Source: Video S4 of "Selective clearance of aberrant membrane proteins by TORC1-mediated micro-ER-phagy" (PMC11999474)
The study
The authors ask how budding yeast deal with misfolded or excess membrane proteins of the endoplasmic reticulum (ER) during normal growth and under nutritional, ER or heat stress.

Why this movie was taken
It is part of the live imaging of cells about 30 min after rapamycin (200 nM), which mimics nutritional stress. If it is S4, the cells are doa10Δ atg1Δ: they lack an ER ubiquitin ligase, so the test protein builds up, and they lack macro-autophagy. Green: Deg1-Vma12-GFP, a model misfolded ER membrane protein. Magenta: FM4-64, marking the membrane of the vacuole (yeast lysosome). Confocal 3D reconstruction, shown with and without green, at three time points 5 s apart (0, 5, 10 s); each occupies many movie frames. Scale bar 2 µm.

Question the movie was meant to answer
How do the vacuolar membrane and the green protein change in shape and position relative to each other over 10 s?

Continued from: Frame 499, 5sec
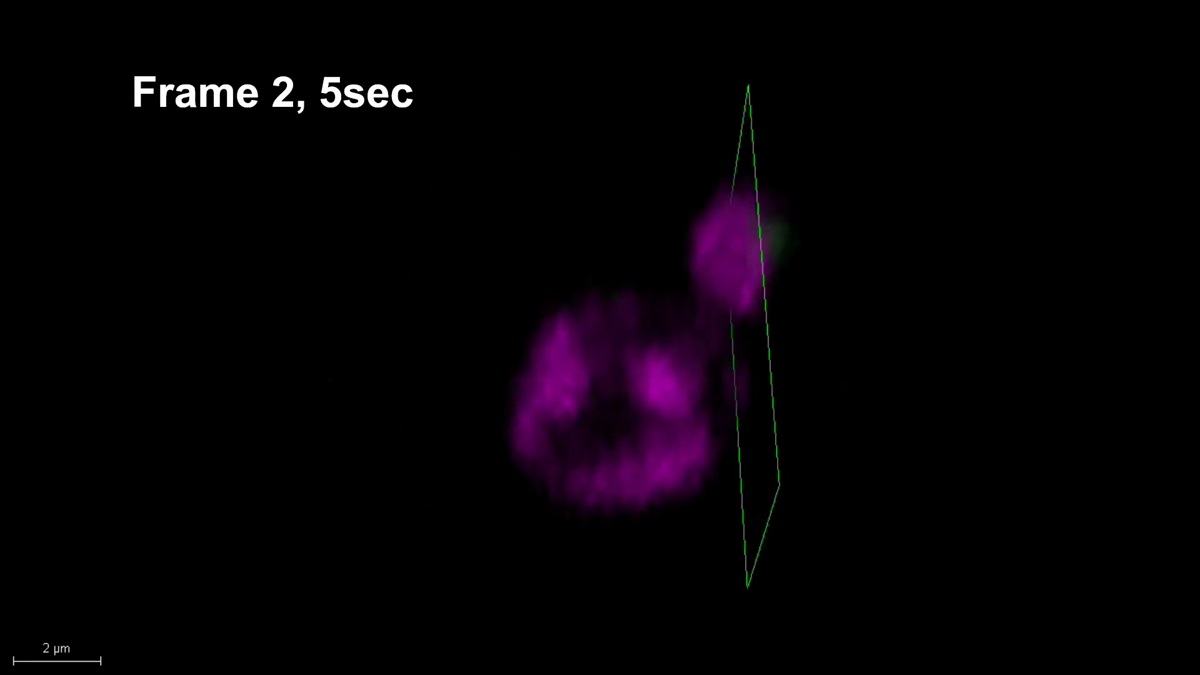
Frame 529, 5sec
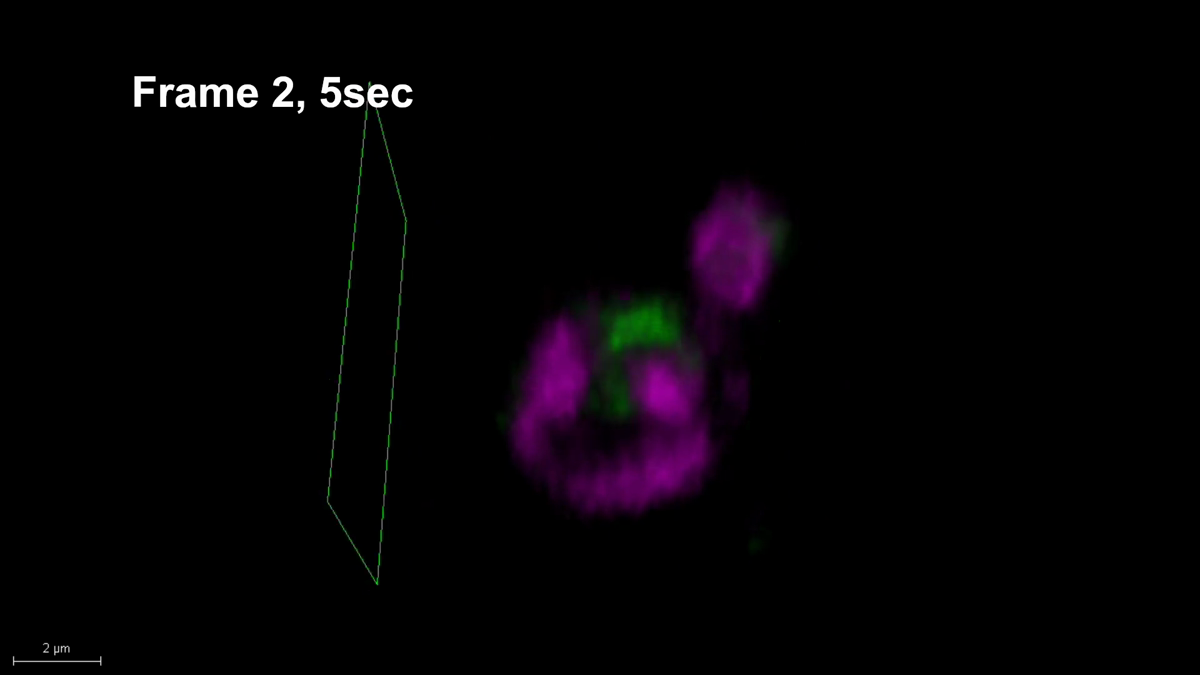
The ER and vacuole are still in their 5 s state. Deg1-Vma12-GFP was fully hidden and then restored, with a slight tilt at the end, so its return is neither synthesis nor movement.

As GFP returns, the ER again forms a dim column running from the strong cap down between the two FM4-64-rich shoulders, stopping at the edge of the dark lumen. The small tilt thins the join but does not clearly break it, which favours ER still attached to the nuclear-envelope-like ER over a pinched-off piece, although depth overlap remains possible. The cap also bends around one shoulder as a faint extension. The untilted 5 s view showed the ring's bud-facing wall there, so this is probably that wall seen obliquely rather than ER draping over the vacuole.

With all GFP hidden, faint FM4-64 remains where the cap sits. The sharper view showed that it avoids the brightest GFP, so a thin vacuolar lip, a lobe or an endosome are the likely sources. Closure is still not shown.

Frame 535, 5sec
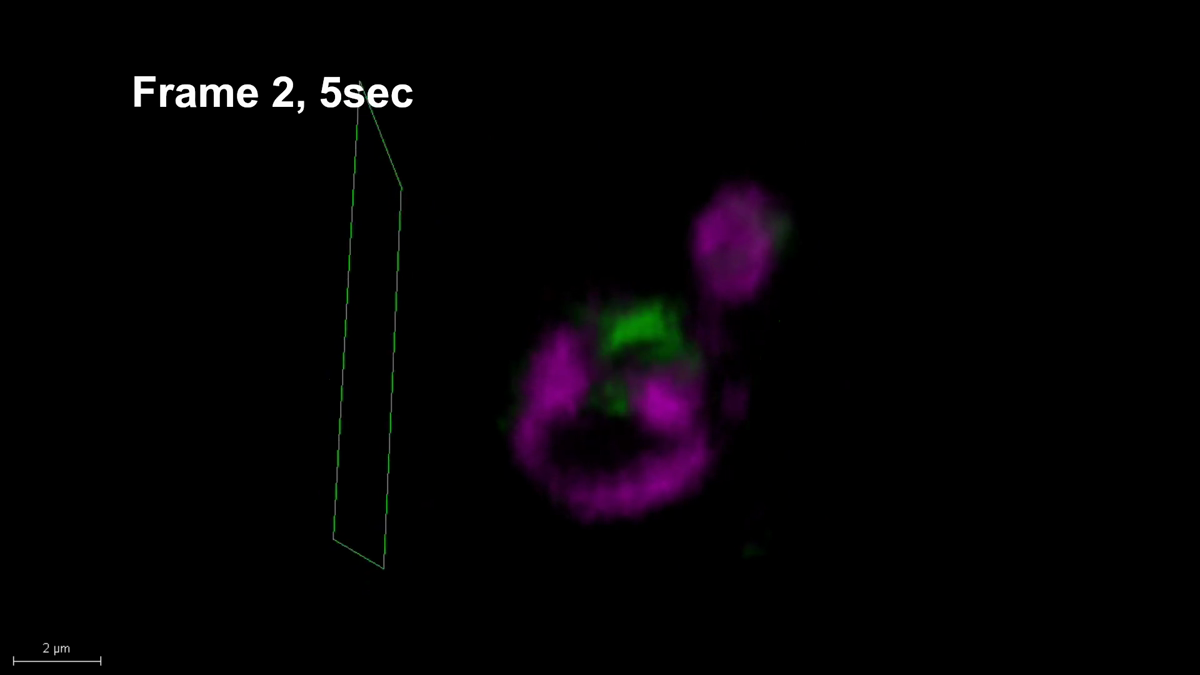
The ER and vacuole are still in their 5 s state. A small tilt of the volume, not movement or fission, makes the Deg1-Vma12-GFP column come apart between the two FM4-64-rich shoulders.

The inner GFP now appears as a compact spot roughly 0.5 by 0.75 µm at the edge of the vacuolar lumen, with a dark gap between it and the strong cap. My last note took the persisting join as favouring attached ER; the join was probably at least partly overlap in depth, so that support weakens. The spot could still be the vacuole-facing arc of a nuclear envelope whose side walls are faint here, or ER entering a vacuolar pocket. Its size does not decide, because both a piece of ER about to be taken up and a foreshortened arc could look like this. No FM4-64 closes around it, and it borders the lumen rather than floating inside, so pinching-off is not shown.

The cap's dim extension over one shoulder is clearer from this angle, as expected if it is the ring's bud-facing wall turning back into view.

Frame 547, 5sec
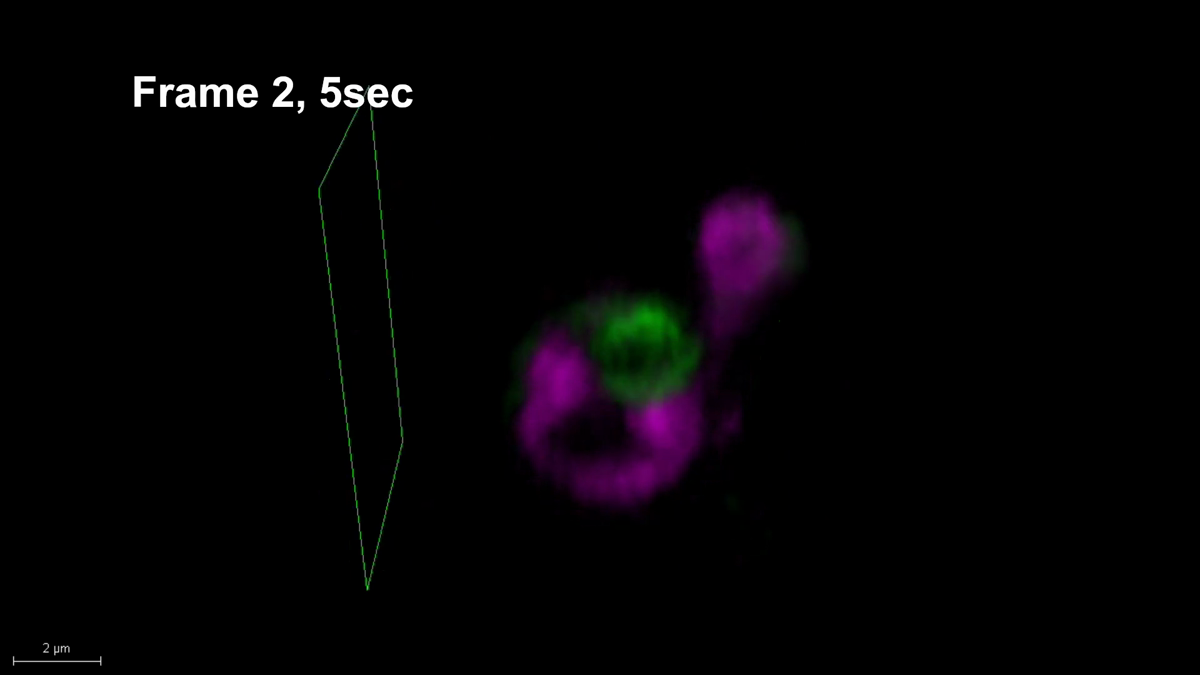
The ER and vacuole are still in their 5 s state, and tilting the volume shows that the Deg1-Vma12-GFP cap and inner spot probably belong to one structure. They join smoothly into a closed ring nearly 2.5 µm across around a dim interior, as expected for a nuclear envelope. The spot becomes part of the vacuole-facing arc, so the gap in my last note was probably a faint stretch of envelope at that angle, not a sign of detachment.

The cap's extension over one shoulder becomes the ring's bud-facing wall, which confirms that reading. A fainter GFP arc skirts the other shoulder's outer flank, probably peripheral ER.

A similar ring appeared at 0 s, so the nucleus seems to have stayed cradled in the vacuole's dent over 5 s. This favours a stable nucleus-vacuole contact over rapid engulfment of the whole structure, but uptake of a small ER piece could still be hidden.

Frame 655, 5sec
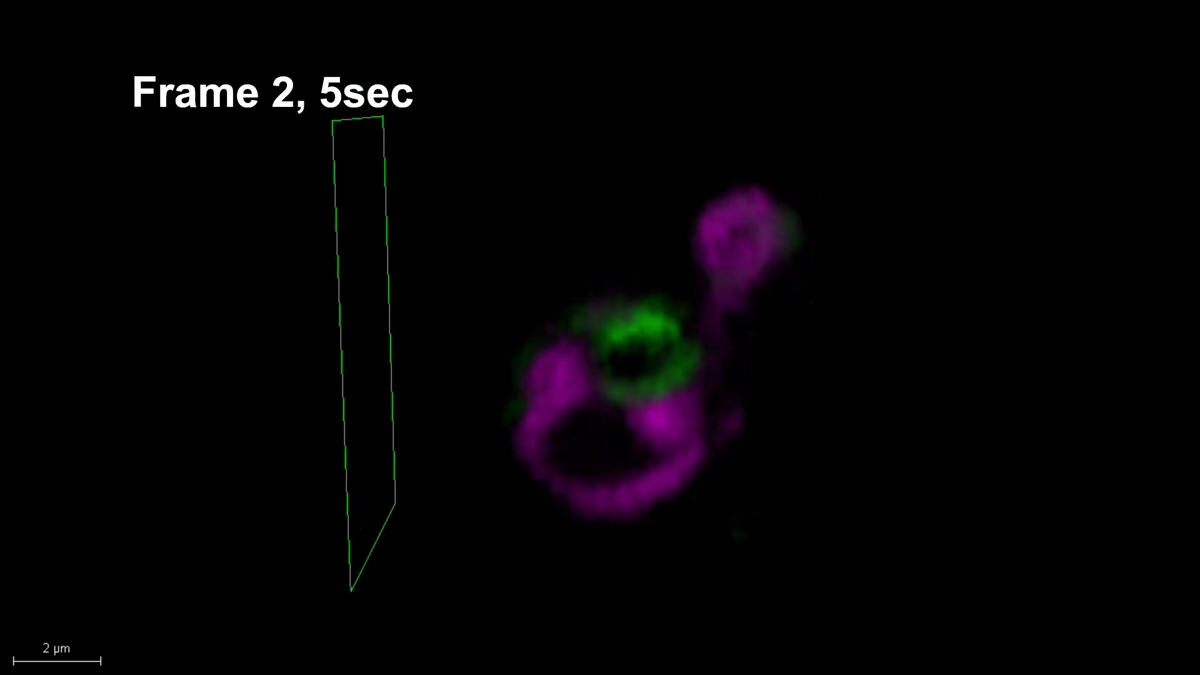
The ER and vacuole are still in their 5 s state: Deg1-Vma12-GFP was cut away and restored digitally, and the volume then tilted.

With GFP hidden, FM4-64 forms a faint hook that rises from beside one shoulder and curls over the hollow where the ER ring sits. It ends near where the strongest GFP begins, which rules out simple bleed-through and favours a vacuolar lip or lobe, or a nearby endosome. The other side stays open, and a dim band again joins the shoulders beneath the ring. The nuclear-envelope-like ER therefore looks cupped, not enclosed.

After the tilt, the ring's unlabelled interior and the vacuolar lumen both become clearer, with no distinct GFP body in the lumen. The smaller vacuole regains its hollow centre with only a slight change of angle, so its loss on reaching 5 s says little about that organelle. The flatter lumen is different: it appeared between views taken at the same angle, so tilt does not explain it, although the change is only about 0.2 µm and a shifted optical section could produce it.

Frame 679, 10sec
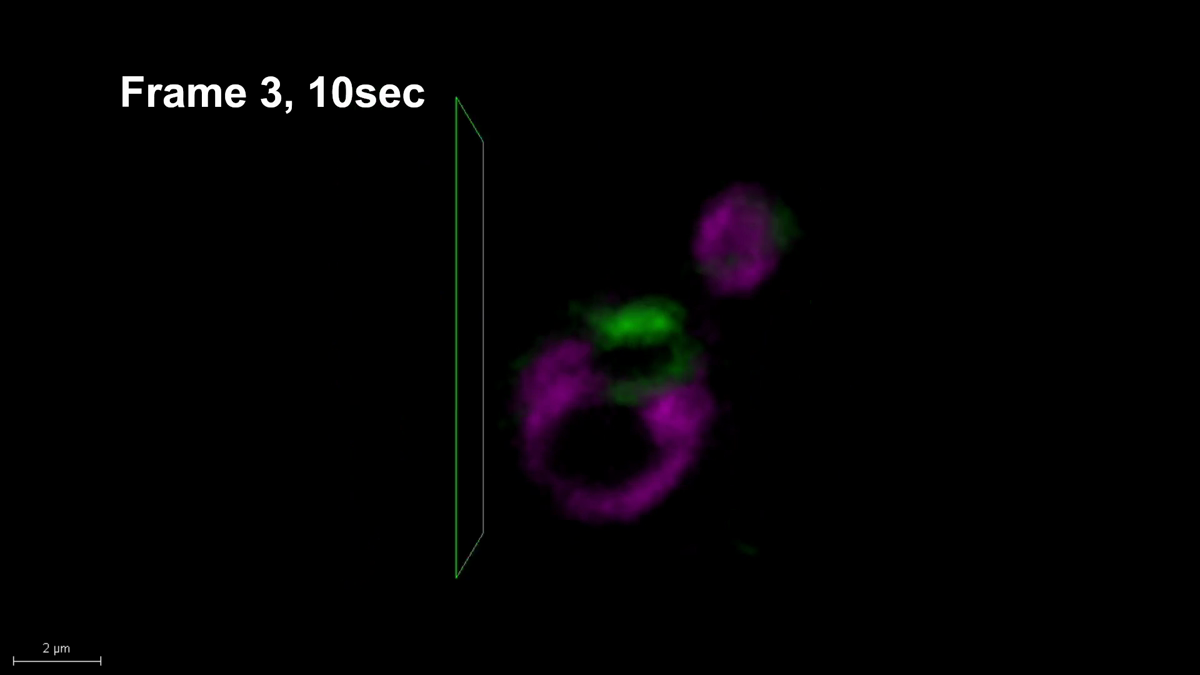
At 10 s the vacuole still cradles the nuclear-envelope-like ER, and both have changed modestly between views at the same angle, so tilt cannot explain it. The Deg1-Vma12-GFP ring keeps its outer size, about 2.5 µm each way, and the height of its interior, so it has not been squashed. Its walls differ: GFP beside one shoulder fades to about a quarter while the cap and vacuole-facing arc hold steady, and the bud-facing wall thins by about 0.5 µm. The interior therefore looks stretched sideways. The envelope may have turned or slid in the dent, or ER stacked along its sides may have shifted. The lumen is rounder and slightly taller, as a soft vacuole adjusting to it could be. The shoulder beside the faded wall is no wider, so membrane advancing along the ER, as engulfment would require, is not apparent.

The smaller vacuole has lost its tail, where FM4-64 falls about fivefold, and its outline shrinks by about an eighth; an FM4-64 spot beside the large vacuole has gone. An inheritance strand or endosome could move this quickly, but their simultaneous loss also fits a small focus shift, which could contribute to the ring's change too. No GFP body lies free in the lumen; pinching-off is not shown.

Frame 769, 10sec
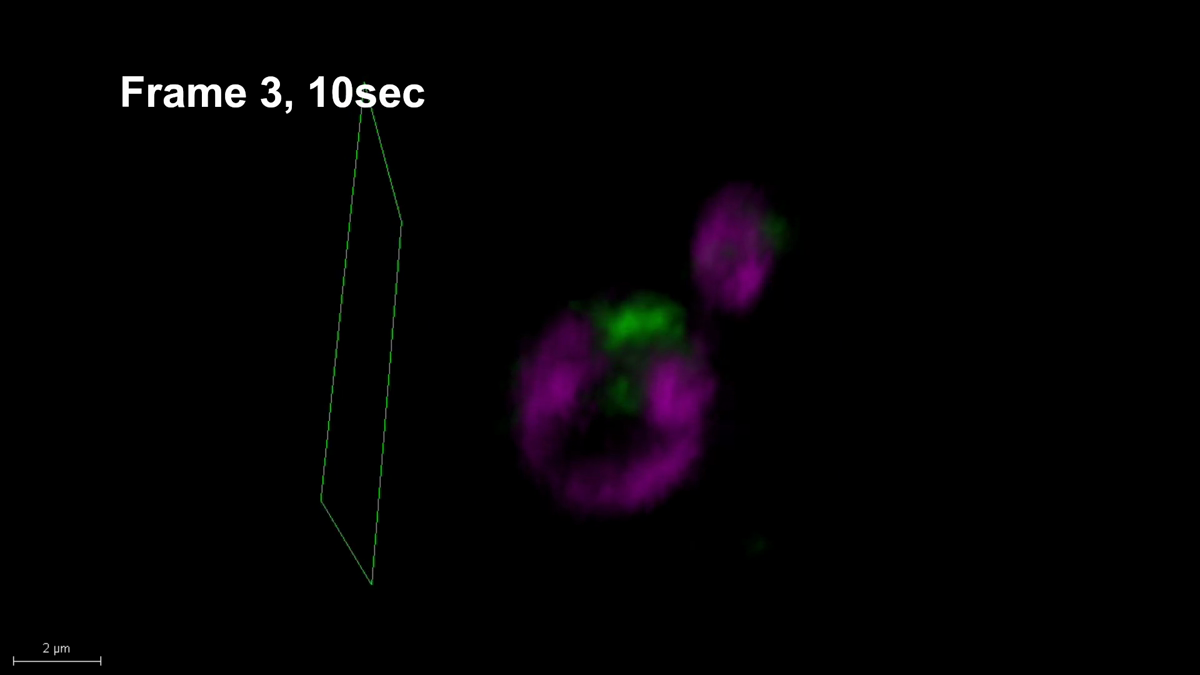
The ER and vacuole are still in their 10 s state: Deg1-Vma12-GFP was hidden and restored digitally, and the volume was then tilted. With GFP hidden, a continuous FM4-64 band joins the two shoulders beneath the hollow, no brighter at its weakest point than at 0 and 5 s. What differs is that the bright parts of the shoulders stand further apart, roughly 1.4 µm against 0.6 to 1 µm, leaving a longer thin stretch where the ER's arc lies. The dent may have widened as the envelope shifted. Vacuolar membrane therefore probably lines the contact, but the GFP arc overlaps the band and both end together at the lumen, so the image cannot place the arc's ER on one side of that membrane.

A faint FM4-64 patch still overlies the cap near one shoulder, with dim fragments beyond the other. These could be lips of a deep vacuolar cup, lobes or endosomes, and gaps remain.

After the tilt, the ring again resolves into a cap and an inner spot between the shoulders, as at 0 and 5 s, so this separation is not pinching-off. Faint FM4-64 also shows between the two vacuoles at this blurrier angle, which could be a thin remnant of the tail or smear from its neighbours.

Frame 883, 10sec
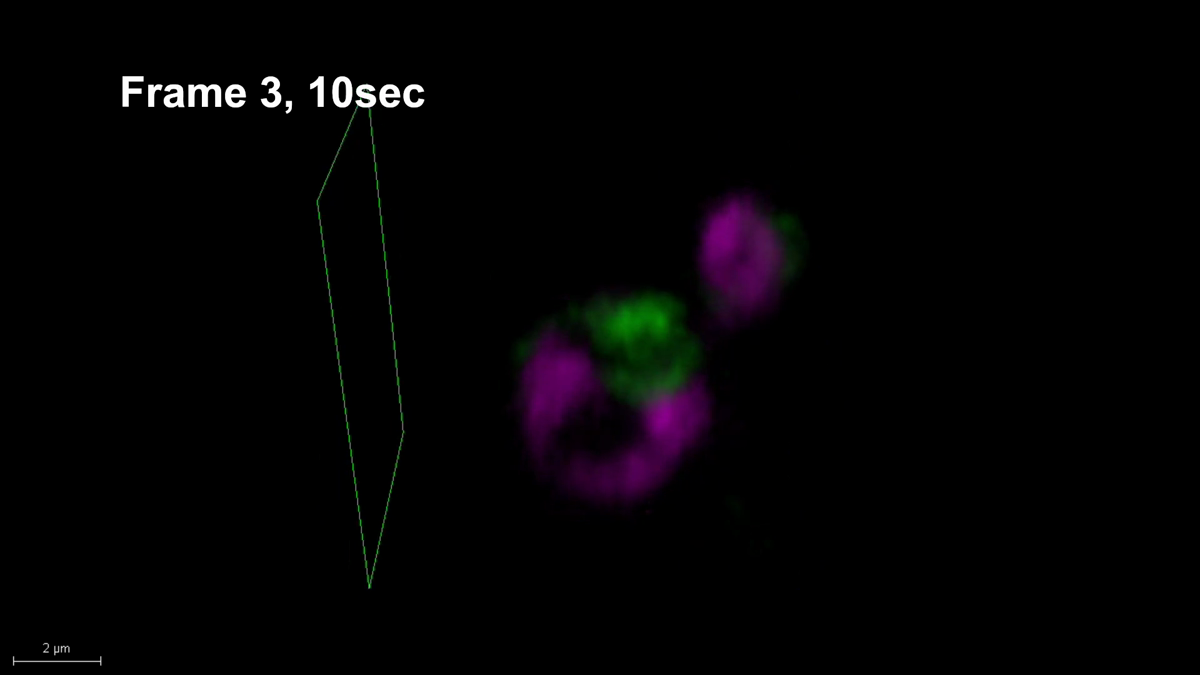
The ER and vacuole are still in their 10 s state: Deg1-Vma12-GFP was hidden and restored digitally, and the volume then tilted, so neither its loss nor the new arrangement is biological. The tilt again merges the strong cap and inner spot into one rounded ring, nearly 2.5 µm across with a dim interior, as expected of a nuclear envelope. At the matching 5 s tilt the ring was about as large and round, so the envelope has kept its overall shape. The fading of the wall beside one shoulder cannot be judged from this blurrier angle.

The envelope's vacuole-facing side overlaps FM4-64 at one shoulder, consistent with close contact, and no GFP body lies free in the lumen. With GFP hidden, faint FM4-64 still extends from the other shoulder over the cap's position, which leaves a partial vacuolar lip possible.

Across 10 s, the vacuole therefore appears to keep cradling the ER; uptake of a small piece remains unproven. Faint GFP along the smaller vacuole's far side is probably bud ER.

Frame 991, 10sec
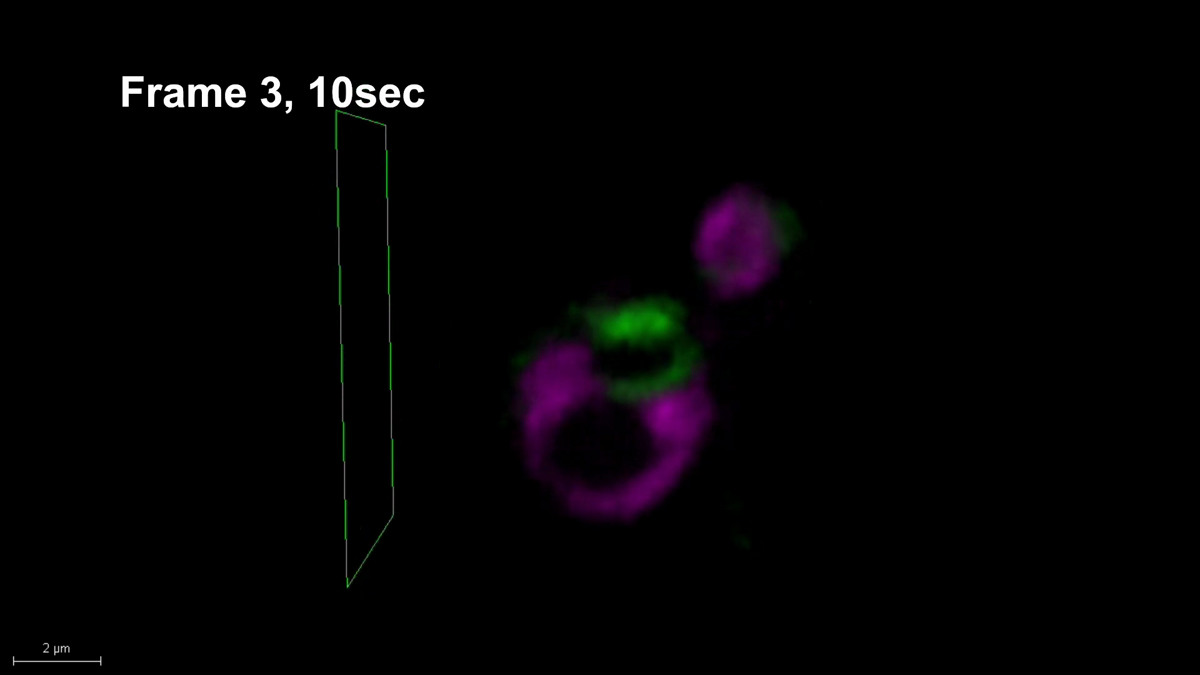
The ER and vacuole are still in their 10 s state: Deg1-Vma12-GFP was hidden and restored digitally, and the volume was then tilted. The vacuole still cups the ER without visibly taking in a piece. From this less smeared angle, the GFP ring again has a sideways-stretched interior, as on reaching 10 s. The ring's outer outline is nearly as tall as wide, and the thick cap takes up much of its height, so extra ER stacked against the nuclear envelope could give this shape without a squeezed nucleus.

The ring is closed on the bud-facing side and faint beside the opposite shoulder, as when the 10 s volume first appeared. With GFP hidden, faint FM4-64 arches from that shoulder over the hollow, probably a partial vacuolar lip, though a lobe or endosome remains possible; it is absent from the brightest part of the cap, so it is not bleed-through. The vacuole-facing arc borders the lumen where the FM4-64 band joined the shoulders, so the two membranes are too close to resolve. No GFP body lies free in the lumen.

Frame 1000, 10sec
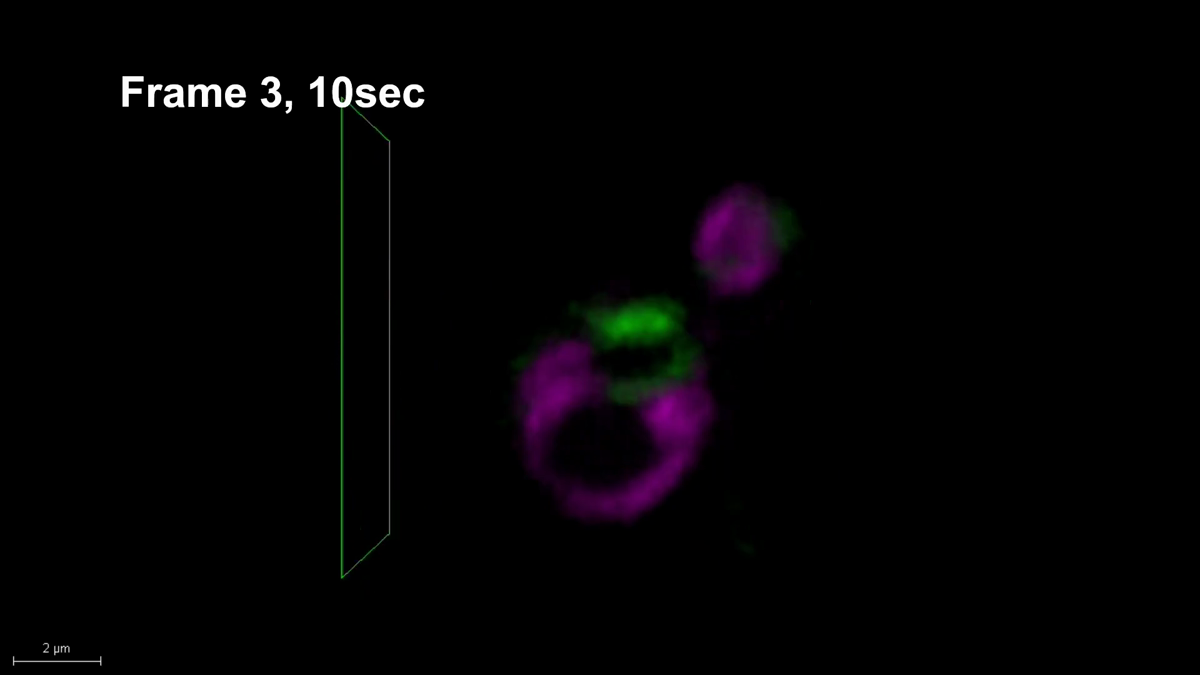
The ER and vacuole are still in their 10 s state; only a slight tilt separates these views, so neither organelle has moved. The vacuole still cups the nuclear-envelope-like ER, with no Deg1-Vma12-GFP body free in the lumen.

The ring's vacuole-facing arc dims and its join to the bud-facing side wall thins, while the strong cap hardly changes. This arc is probably a thin sheet whose apparent continuity depends on angle, so the fading is neither loss of protein nor a piece of ER pinching off. Its signal now looks mixed with faint FM4-64 reaching in from the opposite shoulder, which fits ER and vacuolar membrane lying closer together than the microscope can resolve. That is expected of a nucleus-vacuole contact, and equally of ER at the mouth of a shallow vacuolar pocket, so this view does not decide between them.

